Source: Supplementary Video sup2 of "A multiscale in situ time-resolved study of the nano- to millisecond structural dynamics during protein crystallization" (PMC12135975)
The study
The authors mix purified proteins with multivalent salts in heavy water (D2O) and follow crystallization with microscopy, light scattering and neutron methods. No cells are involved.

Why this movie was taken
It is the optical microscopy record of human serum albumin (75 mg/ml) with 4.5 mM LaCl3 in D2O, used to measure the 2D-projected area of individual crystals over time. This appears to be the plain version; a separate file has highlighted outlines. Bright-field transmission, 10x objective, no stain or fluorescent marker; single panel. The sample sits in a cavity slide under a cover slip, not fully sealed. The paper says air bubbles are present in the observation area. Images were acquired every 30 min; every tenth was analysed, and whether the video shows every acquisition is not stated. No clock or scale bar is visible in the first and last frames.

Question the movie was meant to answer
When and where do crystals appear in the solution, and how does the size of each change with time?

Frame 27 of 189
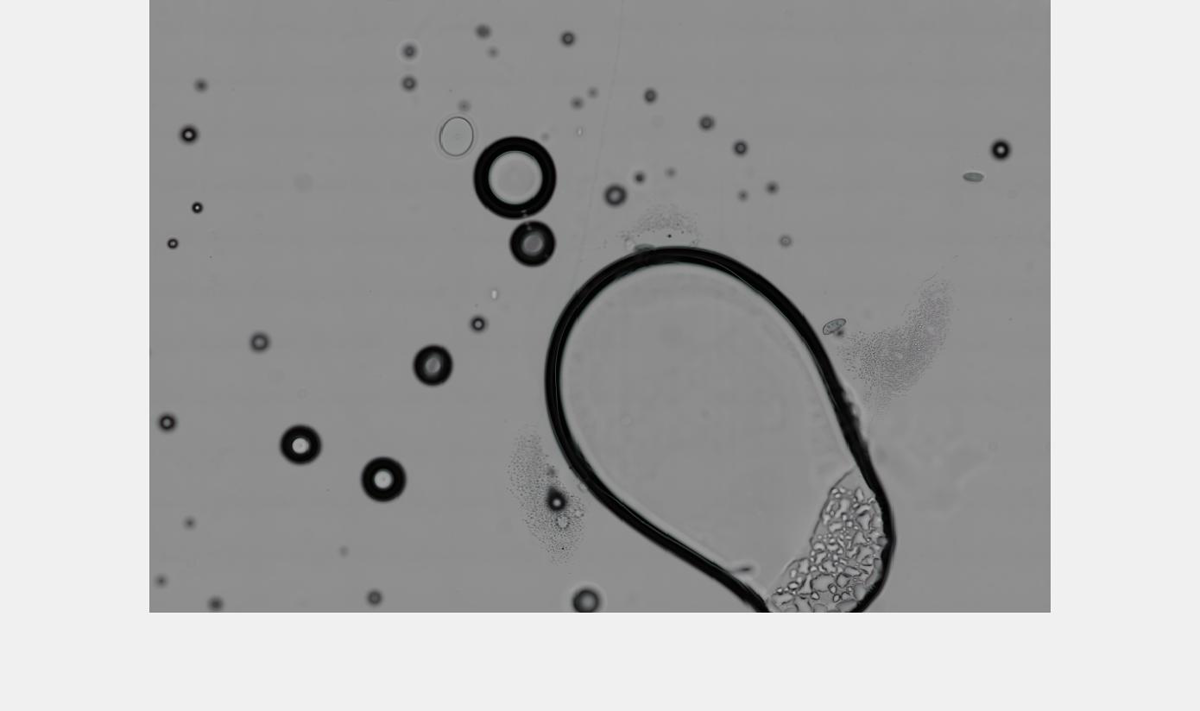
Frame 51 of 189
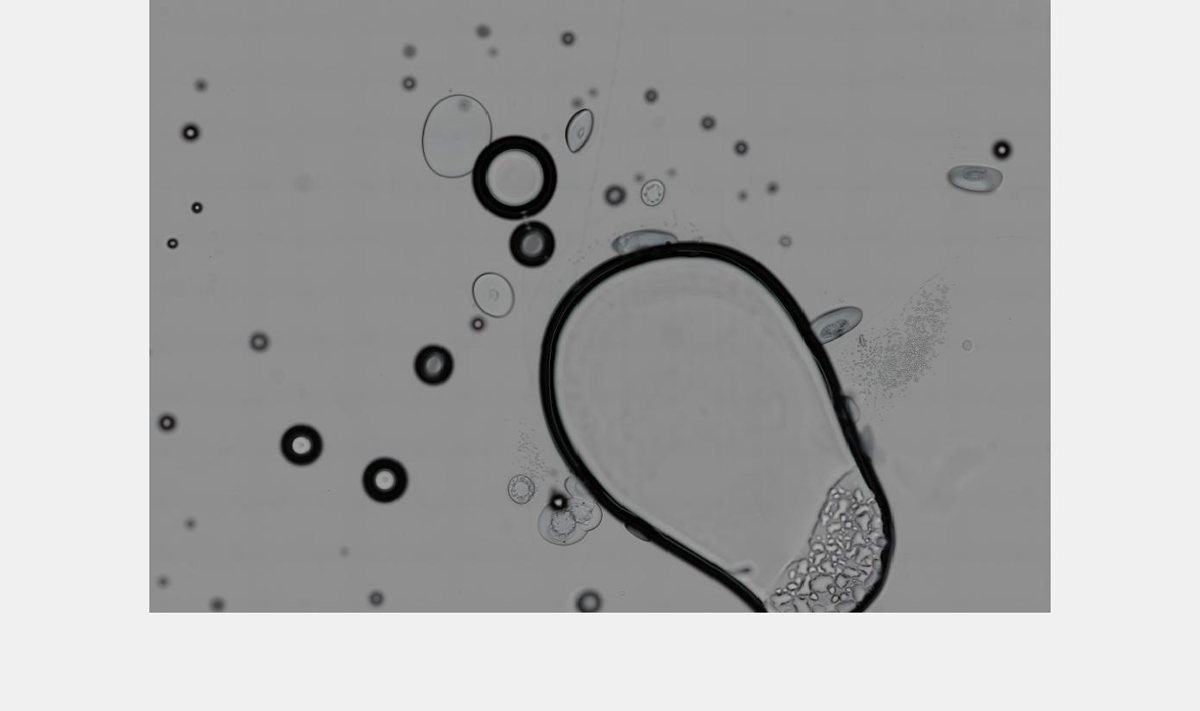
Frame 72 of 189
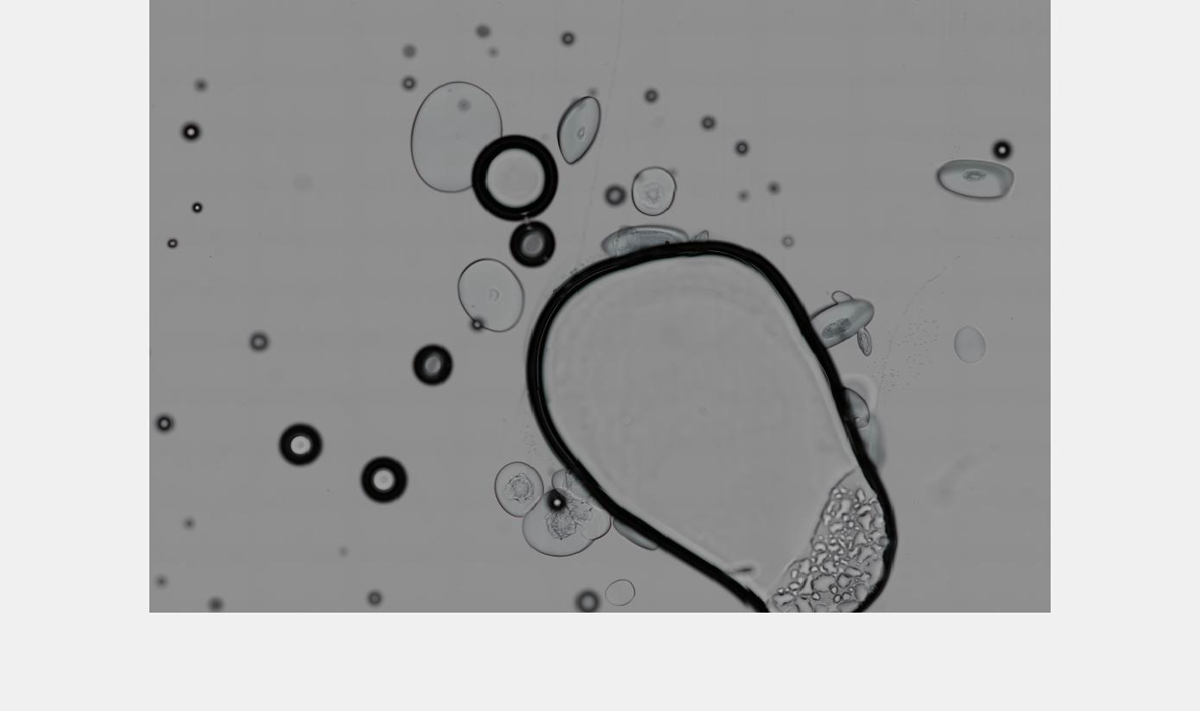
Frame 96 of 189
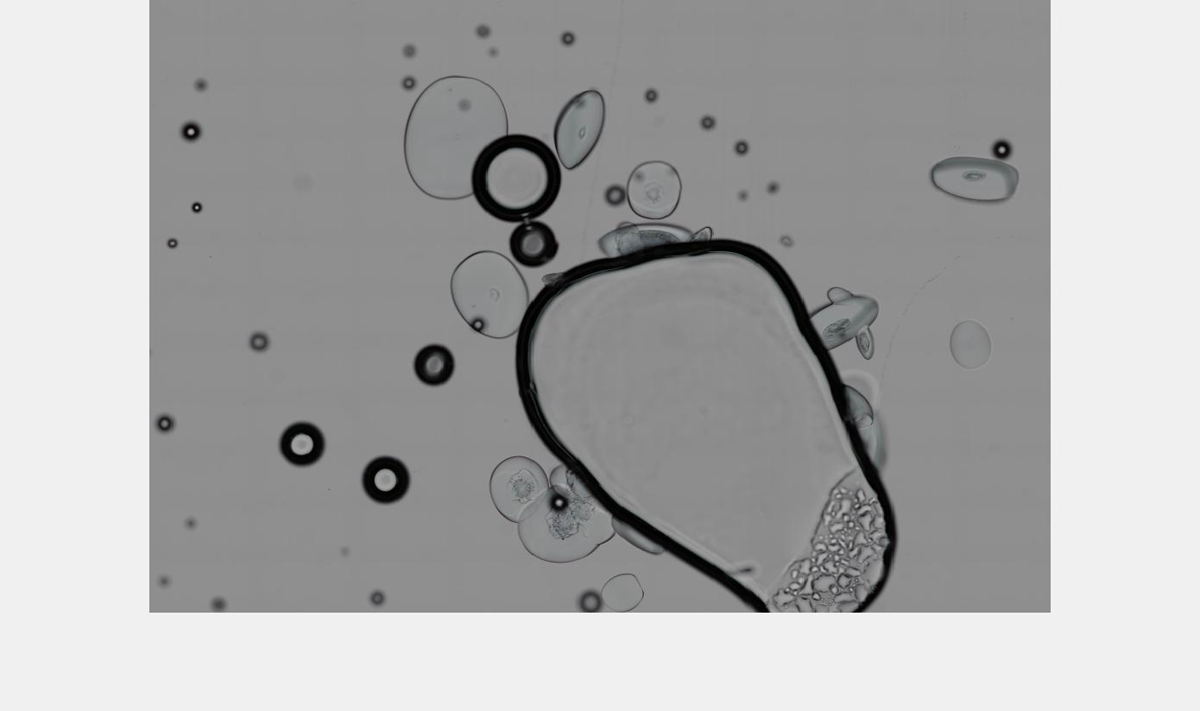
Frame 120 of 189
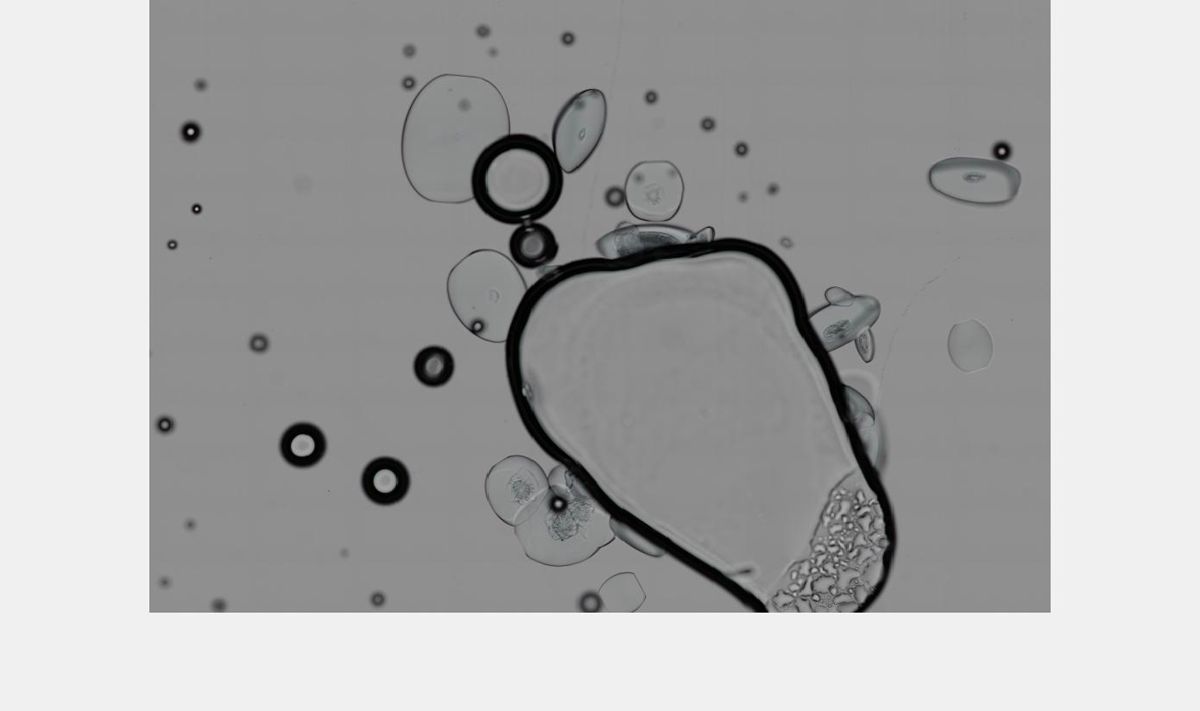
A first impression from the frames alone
Granular rings enclosed in crystals reorganise after growth has passed them. Frames: crystals in the lower-left patch start as scalloped, granule-edged rings. They then grow a clear outer zone while the ring keeps roughly its size. Between about frames 49 and 96 the separate granules become a branched network, and the ring in the plate above the bubble contracts. Frozen growth defects should not reorganise like this. Inference: crystals may trap dense liquid or solvent that later ripens, crystallizes or connects through channels. The ring radius may mark the switch from growth within dense material to growth in dilute solution. A feature on the crystal's face or underside is also possible.

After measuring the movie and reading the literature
Buried crystal cores rearrange, then freeze
In one recording, three protein crystals that grew over rings of tiny granules showed cores that changed appearance for several hours and then stopped, perhaps because liquid was still trapped at one crystal face, although light-bending by the crystal could mimic part of this.

Untested first: nothing in this recording gives the depth, chemistry or liquid state of the granules. My one control for refraction came out against a key argument.

In this albumin-lanthanum sample, grey granular patches fade while crystals grow. The claim is that granule rings reorganise after enclosure. The image change is real in 3 of 3 measured granule-edged crystals, all in one recording. They begin as bright spots bordered by granules, then a smooth edge runs outward over a clear zone. Two details need correcting. The ring does not keep its size: in the main crystal it grows from 6.5 to 12.5 px between frames 30 and 60. And the change is a short episode: similarity to frame 120 goes from 0.51 to 0.91 (main) and 0.34 to 0.94 (top plate) over frames 56-72, and from 0.17 to 0.90 (left) over 56-80, then stays at 0.90 or more through frame 184. At 30 min per frame (inferred) that is about 28-40 h, near the paper's fastest growth, 32 h. Granules join into a branched texture in 2 of 3; clear spokes appear in 1 of 3. Static bubbles are unchanged, so global focus drift is excluded.

Where the granules sit is unresolved. A single dark speck moved about 6 px toward the main crystal before contact. The edge passed it near frame 50, and its image then moved 4 px farther inward and stopped. I had read this as proof of liquid beneath the crystal. But 4 of 4 out-of-focus dots also shifted by 1-5 px when overgrown (not drift-corrected). They moved outward, opposite to the speck, yet they lie in another plane, so refraction cannot be ruled out.

I still favour, at about 45%, a thin liquid space at one crystal face in which overgrown droplets merge or are consumed until it closes, because new connections and spokes are hard to make with a smooth lens. Refraction of a static pattern is the main rival (27%). Also against a droplet-specific cause: 2 of 3 plates outside visible patches have cores that change and freeze, at about frames 46 and 75, so no common stop signal is shown. The second salt condition has no granular patch and cannot test the granular case.

The paper measures outlines only; late cores are visible, unremarked, in Fig. 1a. The nearest opened work is growth of salt crystals against glass, with central cavities and inward fingers. What is new is a live protein example; its cause is open. A z-stack of one core at 30-35 h would decide.

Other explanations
1. Local refraction by the thickening crystal changes the image of a static basal pattern, about 27%. For: 4 of 4 dots shift when overgrown, one is strongly distorted; droplet-free ring cores contract early (plate 492, f36-44). Against: merging granules and new spokes.
2. Inclusions inside the lattice that ripen or connect (first reader), about 16%. For: enclosed in projection, texture changes after enclosure. Against: complete freeze; no depth evidence that they are inside.
3. New crystal, twin or pitting on the core face, about 10%. For: extra outlines expand around the left core from 12 to about 17 px, f60-85. Against: no facets resolved.
4. Global focus drift, jitter, splicing, about 2%. Against: stable bubbles, no duplicates.

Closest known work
PMC9669051 (nearest; opened, passages): NaClO3 and CaCO3 crystals near glass grow on the confined face through a liquid film; layers move inward from the edge, a central cavity can remain, and fronts can finger. Same: delayed growth under a face, inward or branched pattern. Differs: inorganic salts, nanometre gaps, no droplets.
PMC9817074 (opened, passages): ibuprofen dense liquid followed by core-shell crystals with dissolving or recrystallizing cores. Same: a changing core after a dense-liquid stage. Differs: small molecule; core inferred from products.
PMC12135975 (source; opened): same data, area only.
Banks et al. 2024 (same protein and salt in H2O, cited by the source): not found by search, not read.
Left as new: a live record of overgrown granules changing beneath or within 3 protein crystals, then freezing; its cause is untested. Ten searches found no such report.

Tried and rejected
Speck as proof of liquid under the crystal: withdrawn; refraction control shows shifts of similar size. First control tracking was unusable, as trackers locked on to crystal edges; redone with edge rejection, where the neighbouring reference bubbles still failed, so shifts are not drift-corrected. First speck track jumped to ring features and first top-plate profile was miscentred; both redone. Common freezing set by loss of free droplets: rejected as general (plates freeze at about f46 and f75). Constant ring size: rejected. Global focus drift: rejected. Droplet counts in boxes later covered by crystals or bubble (LL_up, top after f65): not used.

